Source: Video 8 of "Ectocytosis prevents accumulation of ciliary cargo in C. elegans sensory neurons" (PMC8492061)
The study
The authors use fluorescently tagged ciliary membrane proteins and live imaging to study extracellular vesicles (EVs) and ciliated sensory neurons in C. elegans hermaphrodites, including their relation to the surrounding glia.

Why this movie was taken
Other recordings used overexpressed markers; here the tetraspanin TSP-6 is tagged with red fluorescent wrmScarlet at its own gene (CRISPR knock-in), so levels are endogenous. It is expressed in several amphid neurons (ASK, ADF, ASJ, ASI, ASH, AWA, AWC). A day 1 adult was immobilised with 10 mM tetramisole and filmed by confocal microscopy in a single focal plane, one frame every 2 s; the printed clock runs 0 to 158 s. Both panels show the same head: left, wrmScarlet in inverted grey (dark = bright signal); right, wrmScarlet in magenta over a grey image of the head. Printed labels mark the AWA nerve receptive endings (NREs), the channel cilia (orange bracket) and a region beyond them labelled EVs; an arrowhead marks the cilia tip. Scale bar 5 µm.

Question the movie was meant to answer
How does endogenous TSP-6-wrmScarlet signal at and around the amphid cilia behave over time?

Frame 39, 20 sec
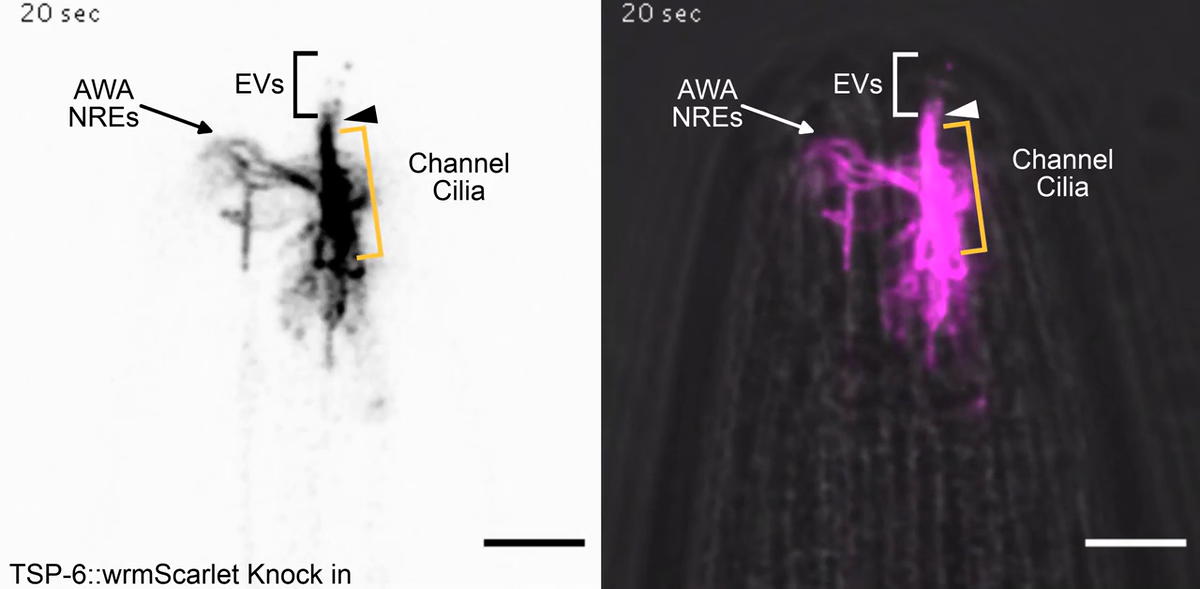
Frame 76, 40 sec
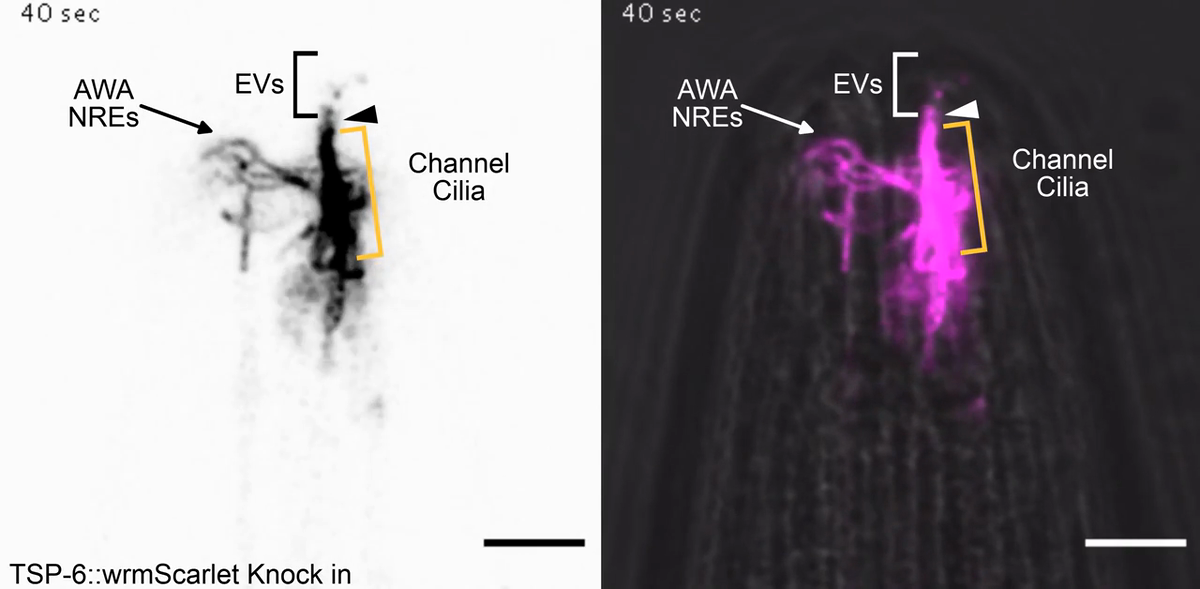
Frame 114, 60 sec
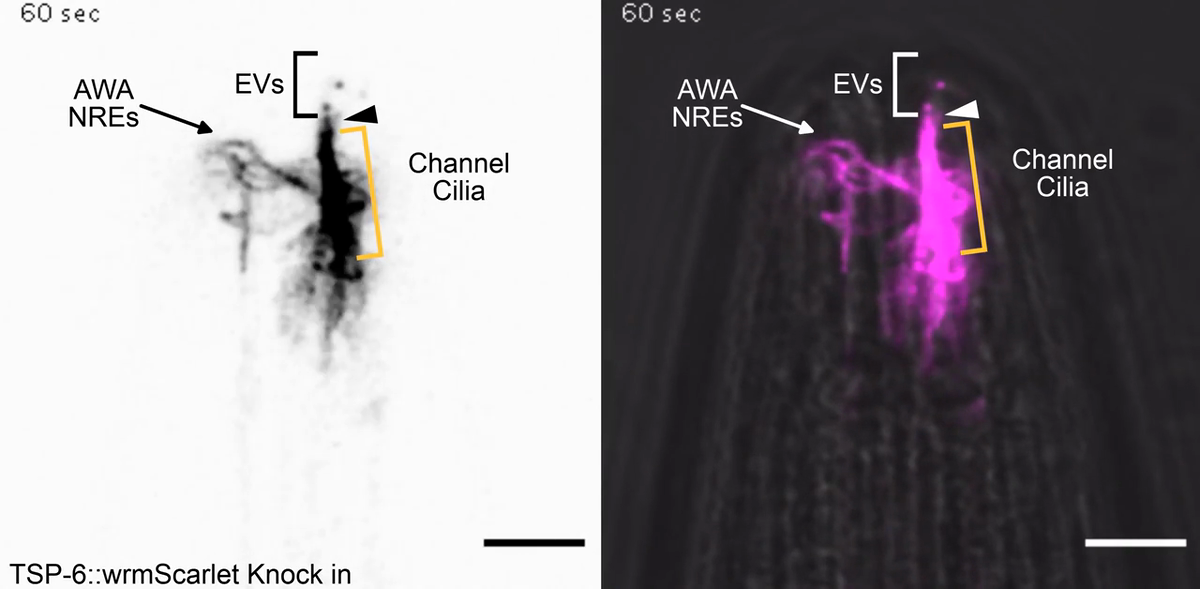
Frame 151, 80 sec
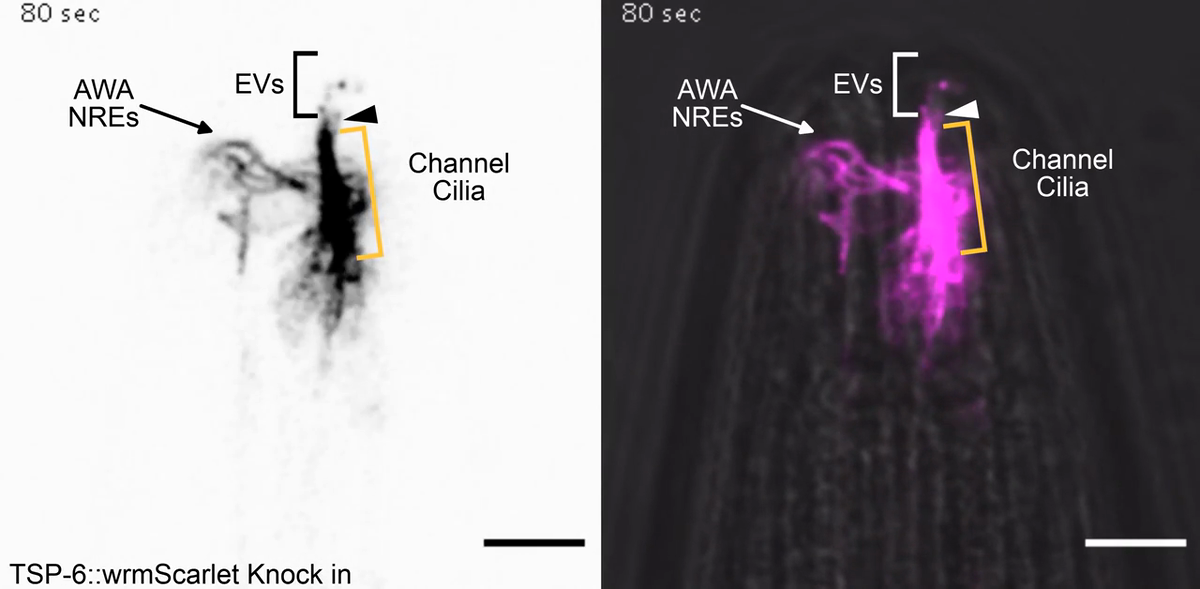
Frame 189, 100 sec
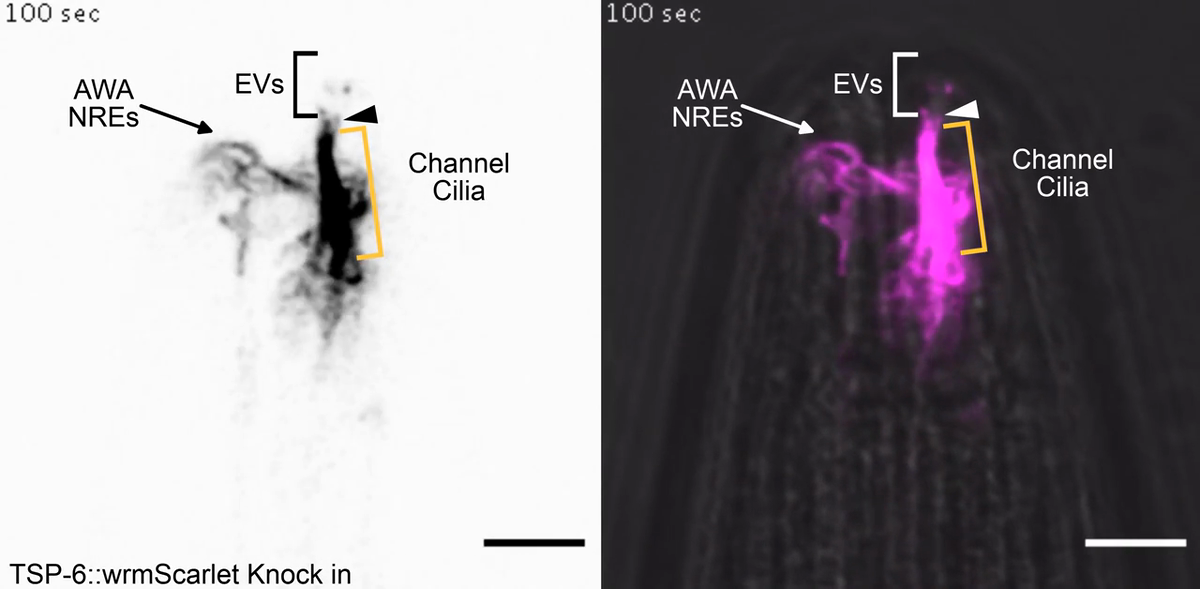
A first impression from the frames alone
Two tip-shed TSP-6 particles halt at nearly the same distance from the cilia, and the first stays for over a minute. Seen: a knob rounds up at the tip from about 14 s, separates at 24 to 36 s, travels about 1 µm outward by 50 s, then shifts only slowly until lost after 134 s. A fainter piece leaves at about 76 s and stops beside it by 88 s, so two spots sit side by side at about 94 to 102 s. Known: a small vesicle in open fluid should wander several micrometres in this time, and the amphid lumen contains matrix. Inference: outward travel then arrest at a shared position suggests a barrier or holding site in the pore (matrix plug, narrowing or tether), so release from the cilium and escape to the outside would be separate steps. Two particles in one animal could coincide by chance.

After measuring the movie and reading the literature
Shed vesicles stall in the worm's sensory pore
In one worm, two vesicles that left the tips of its sensory hairs moved about a micrometre or less and then stayed almost still for 20 to 80 seconds, which fits the authors' own remark that such vesicles are trapped in the pore, although not all of them stopped at the same distance.

The tests this claim most needs, a matrix or cuticle marker, depth, and more animals of this strain, cannot be made from these files. What follows is one animal.

The first reader saw correctly: 2 of 2 described particles advance and stop. After removing repeated frames, a knob at the cilia tip separates, moves outward 0.75 µm between 24 and 50 s, and then stays within 0.14 µm axially until 98 s. It slides slowly sideways, fades, and is lost after about 134 s. Much of its late backward shift is the head retracting; from the saturated tip it remains 1.8-2.1 µm away. A fainter second particle stops by 88 s, on average 0.03 µm from the first axially but 0.65-0.95 µm to the side.

The first particle is held. Its squared displacement over 20 s is 0.038 µm², at least a thousandfold below free diffusion. The same measurement recognises freedom: in one Video 7 animal a released vesicle leaps about 2.4 µm between time points, whereas 3 of 4 Video 7 animals show slow or static vesicles ahead of the cilium. Those animals are mutants with another cargo.

What holds them is untested. Luminal matrix is the likeliest holder because the channel is matrix-filled (PMC3965213). A single moving strand is not supported: 2 of 3 Video 7 pairs move equally but the third does not, and the two particles here drift apart by about 5 px sideways.

A shared barrier is also weakly supported. Earlier faint spots lie at the same level, and Fig 5A shows a cluster about 2 µm ahead of the cilia in another animal. But a further particle here sits, more loosely, about 2.8 µm out, and Fig 5 supplement 1 shows a pair at a similar distance. Coincidence, or a tether to the cilium, remains possible.

The main reading is already printed. The Video 8 legend says the ectosomes are 'trapped within the pore channel occasionally being released to the environment'. Interestingly, the model in Fig 9 omits this step. Retention of shed vesicles in a sensory lumen, apart from release outside, was also described in male cephalic organs (PMC7043889). What is left as new is small: a tracked arrest in one animal and the observation that stopping positions differ within it. I score interest low.

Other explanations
(1) Discrete barrier or narrowing. For: A, B and earlier faint spots share y of about 50-58; Fig 5A shows a cluster about 2 µm ahead of the cilia (my scale reading). Against: another particle sits about 0.9 µm further out in the same animal, and Fig 5 supplement 1 shows a pair about 2.9 µm out (my reading). About 15%.
(2) Chance coincidence of two stops. Rough estimate 8% for two stops within 0.1 µm on a 2.5 µm path, before allowing for noticing it afterwards. Needs many animals; cannot be excluded. About 35% as the reason for the shared position.
(3) Thin membrane tether to the cilium. For: steady distance; a faint line joins cilia and cluster in Fig 5A. Against: none resolved here and A slides sideways. Not testable at this resolution. About 15%.
(4) Drift or focus. Explains much of the shift after 98 s and possibly the fading; not the advance at 24-50 s, which opposes the small head shift. About 5%.
(5) Motion in depth seen as arrest. A's fitted width stays near 3 px to about 106 s, against large excursions; one plane cannot exclude smaller ones. About 5%.

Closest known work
Nearest: PMC8492061 (source, opened, passages and figures): trapping in the pore and occasional release are stated; what is left is the tracked arrest and the spread of stopping positions. PMC7043889 (opened, passages): male cephalic EVs shed into and retained in the sensory lumen, separate from release outside; different organ, sex and cargo, mostly base-shed. PMC3965213 (opened, passages): amphid lumen is matrix-filled and continuous with channel and cuticle pore; anatomy only. PMC12675366 (opened, passages): review, amphid EVs go outside or into glia. PMC9829181 and PMC12633741 (opened, passages): ciliary EV cargo and PI(4,5)P2; no pore stopping position in the passages read.

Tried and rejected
Registering the base region gave zero drift because drawn labels dominate it; replaced by transmitted texture and an AWA box. The same fault spoiled body registration in Video 7, so its tracks are not drift-corrected. I rejected my first idea that all vesicles ride one strand: 1 of 3 Video 7 pairs and the A-B pair here go against it. A bright arc near the stopping level in the grey image is not safe to call cuticle because magenta bleeds into it. The first script failed for a missing module.

